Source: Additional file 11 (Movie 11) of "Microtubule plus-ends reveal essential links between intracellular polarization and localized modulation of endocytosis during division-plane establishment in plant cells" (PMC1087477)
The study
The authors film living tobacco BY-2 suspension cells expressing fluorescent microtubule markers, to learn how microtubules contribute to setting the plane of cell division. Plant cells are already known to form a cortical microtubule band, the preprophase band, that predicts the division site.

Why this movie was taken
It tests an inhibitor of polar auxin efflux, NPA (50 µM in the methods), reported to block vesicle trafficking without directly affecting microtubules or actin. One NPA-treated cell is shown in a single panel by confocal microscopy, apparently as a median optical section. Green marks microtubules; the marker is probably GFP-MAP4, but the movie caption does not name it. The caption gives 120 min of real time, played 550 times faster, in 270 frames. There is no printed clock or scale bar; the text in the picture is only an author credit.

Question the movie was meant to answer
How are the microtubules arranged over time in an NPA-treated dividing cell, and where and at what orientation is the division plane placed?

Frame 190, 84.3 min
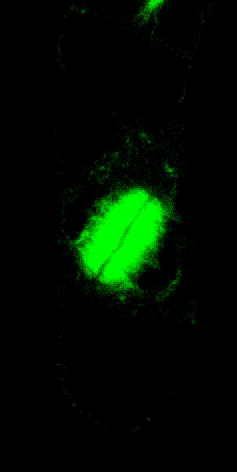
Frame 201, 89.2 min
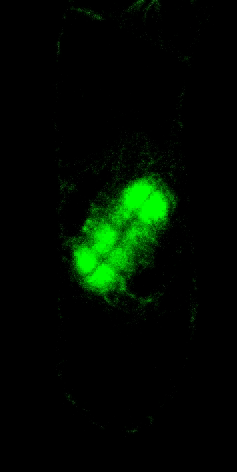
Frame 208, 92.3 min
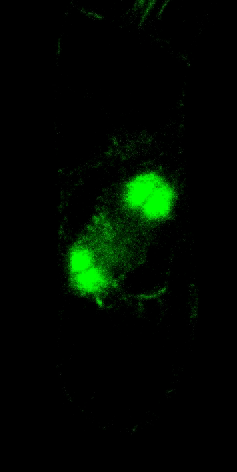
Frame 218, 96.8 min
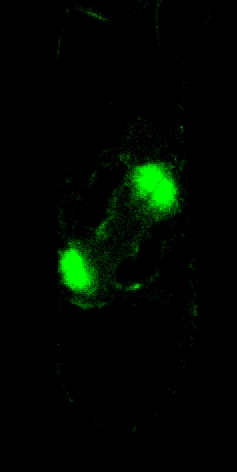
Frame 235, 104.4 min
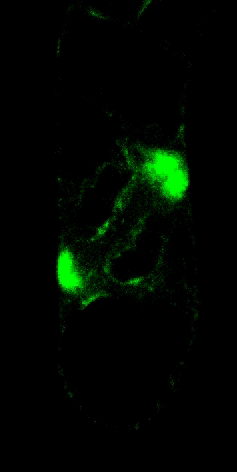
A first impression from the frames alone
The steering bend coincides with the edge becoming separated from the phragmoplast core, as if at a hinge. Seen: up to 85.7 min the midline is nearly straight while the array is a solid slab. By 88.8-89.2 min a dim gap separates the lower left pair from a denser central clump, and only the stretch beyond that gap turns toward transverse before meeting the left wall. The upper right edge keeps its steep line. Inference: the solid array may be too stiff to redirect, and central depolymerisation may mechanically free an edge so that cortical cues can pull or guide it. This would explain why correction starts so late and on one side.

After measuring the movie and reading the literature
Division plate bends as its core clears
In one drug-treated tobacco cell, one edge of the growing division plate turns toward the wall about when it separates from the middle, but the opposite edge separates just as early and stays straight for roughly 7 to 13 more minutes, so separation alone does not explain the turn.

What is missing comes first: this is one cell, and no experiment here cuts the core or delays its loss, so cause is untested.

A plant cell divides by growing a cell plate outward within a microtubule array, the phragmoplast, which begins as a solid disk and clears from the middle. In this NPA-treated cell the disk is tilted about 55°. The question is whether clearing frees an edge to swing toward the wall.

The observation holds at one edge of two. At lower left the gap opens at frame 199 and the bend starts at median frame 202, range 200-207 over 27 settings. The midline falls from 50-57° to 17° by frame 210. Most displacement follows after the central clump has faded.

The hinge explanation is not supported, because the cell carries its own control. The upper-right edge separates at frame 198 and more deeply, yet stays within about 3 px of its line. Its offset passes threshold only at a median of frame 218, and in 9 of 27 settings never; its angle drops only at frame 228, against the wall. Separation is not sufficient and does not explain one-sidedness.

Geometry ranks the two edges correctly. Both dock within stretches of wall first marked by preprophase bands, as the authors state. Straight growth would have missed the left dock by about 45-60 px and the right by 20-32 px. Late guidance to these sites during normal clearing is my best reading, at 55%. Three measurements weaken it: the left front waited near the wall for some minutes, the two edges turned at different distances from it, and drift could not be independently confirmed.

Movie 10, a second cell with no NPA mentioned, counts both ways. Its plate rotates from 13° to 5° while the array is continuous, but a partial dip precedes a kink on one side. Figure 6F shows a curved, apparently continuous phragmoplast, in a single saturated still. An Arabidopsis mutant that keeps a solid disk longer has phragmoplasts that rotate extensively, which does not suggest a solid array is locked, though stage is not given.

The paper shows the straight array and the docked edges, but not the bend or its timing. One relevant paper could not be opened.

Conclusion: a real coincidence at one edge of one cell, probably ordinary late guidance. A permissive role for clearing remains possible, at about 12-15%.

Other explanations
R1, reader's hinge, core loss frees a stiff edge (15%, as permissive factor). FOR: LL bend follows the gap by 0.4-3.6 min; in movie 10 a dip on the kinking side reaches 0.71 by frame 18, before the kink (left end 13° then, 3° at 28, -4° at 40), and the other side has neither until late. AGAINST: UR has the same gap time and a deeper gap but stays straight 16 or more frames by offset and about 30 by angle, roughly 7-13 min; movie 10 rotates from 13° to 5° by frame 28 with a continuous array, its dip never falls below ~0.63 and lies 15-20 px outside the fitted kink; Fig 6F shows a curved, apparently continuous phragmoplast (one saturated still).
R2, clearing and guidance on one shared clock with no causal link: included in the best explanation and not separable from R1 at n = 1 except by UR.
R3, pushing by daughter nucleus or vacuole, or an out-of-plane plate (10%). FOR: dark rounded bodies flank the plate; one section. AGAINST: docking within the PPB stretches.
R4, bending thins the array, not the reverse (10%). FOR: a gap cannot be seen before clipping ends. AGAINST: gap precedes bend in 27 of 27 settings, and the dip precedes the kink in movie 10; both leads are short.
R5, saturation, compression or drift (3%). AGAINST: two measures agree over 10+ frames; drift is a translation and UR does not move sideways with LL.
Other or undecided: 7%.

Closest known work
Nearest on clearing: PMC11074315 (opened, passages). Arabidopsis aur1 aur2 keeps a solid disk array for longer, and its phragmoplast shows extensive rotational motion while wild type stays nearly horizontal. Same: relates disk-to-ring timing and orientation. Differs: no local edge kink, and the kinase acts on more than clearing. It does not suggest that a longer-lived solid array is locked in orientation, but the passages do not say at which stage rotation occurs.
Nearest on the cell: PMC1087477 (opened), docking at two PPBs and tilt correction.
Nearest on guidance: PMC4171706 (opened, passages), myosin VIII and actin bridge the leading edge to the division site; no release by core loss. PMC10291019 (opened), commentary separating early from late guidance. PMC11234383 (opened, passages), misguided phragmoplasts in maize dcd1. PMC10355833 (opened, passages), ring and discontinuous stages, branching ~3 µm from the wall in sac9. PMC2490694 (opened, passages), actin in BY-2 plate expansion; no such bend found.
PMC10118269 (cortical microtubules in telophase) could not be opened and stays a lead.
Left as new: only the measured timing of a one-sided bend against core clearing, in one cell.

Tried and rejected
First midline fit snapped to its 54° reference; replaced by subpixel, 3-frame fits. Lobe axes near the wall dropped because the wall clips the shape. First left-wall PPB search missed the wall column; redone. Movie 10 was first taken as a plain counterexample with a solid array; profiling found a dip on the kinking side. A common turning distance from the wall was rejected: 11-14 against about 4-6 px. Registering the faint outline to measure drift failed, with jumps of tens of px, and the corner peak also failed after frame 230, so drift-corrected docking is not relied on.

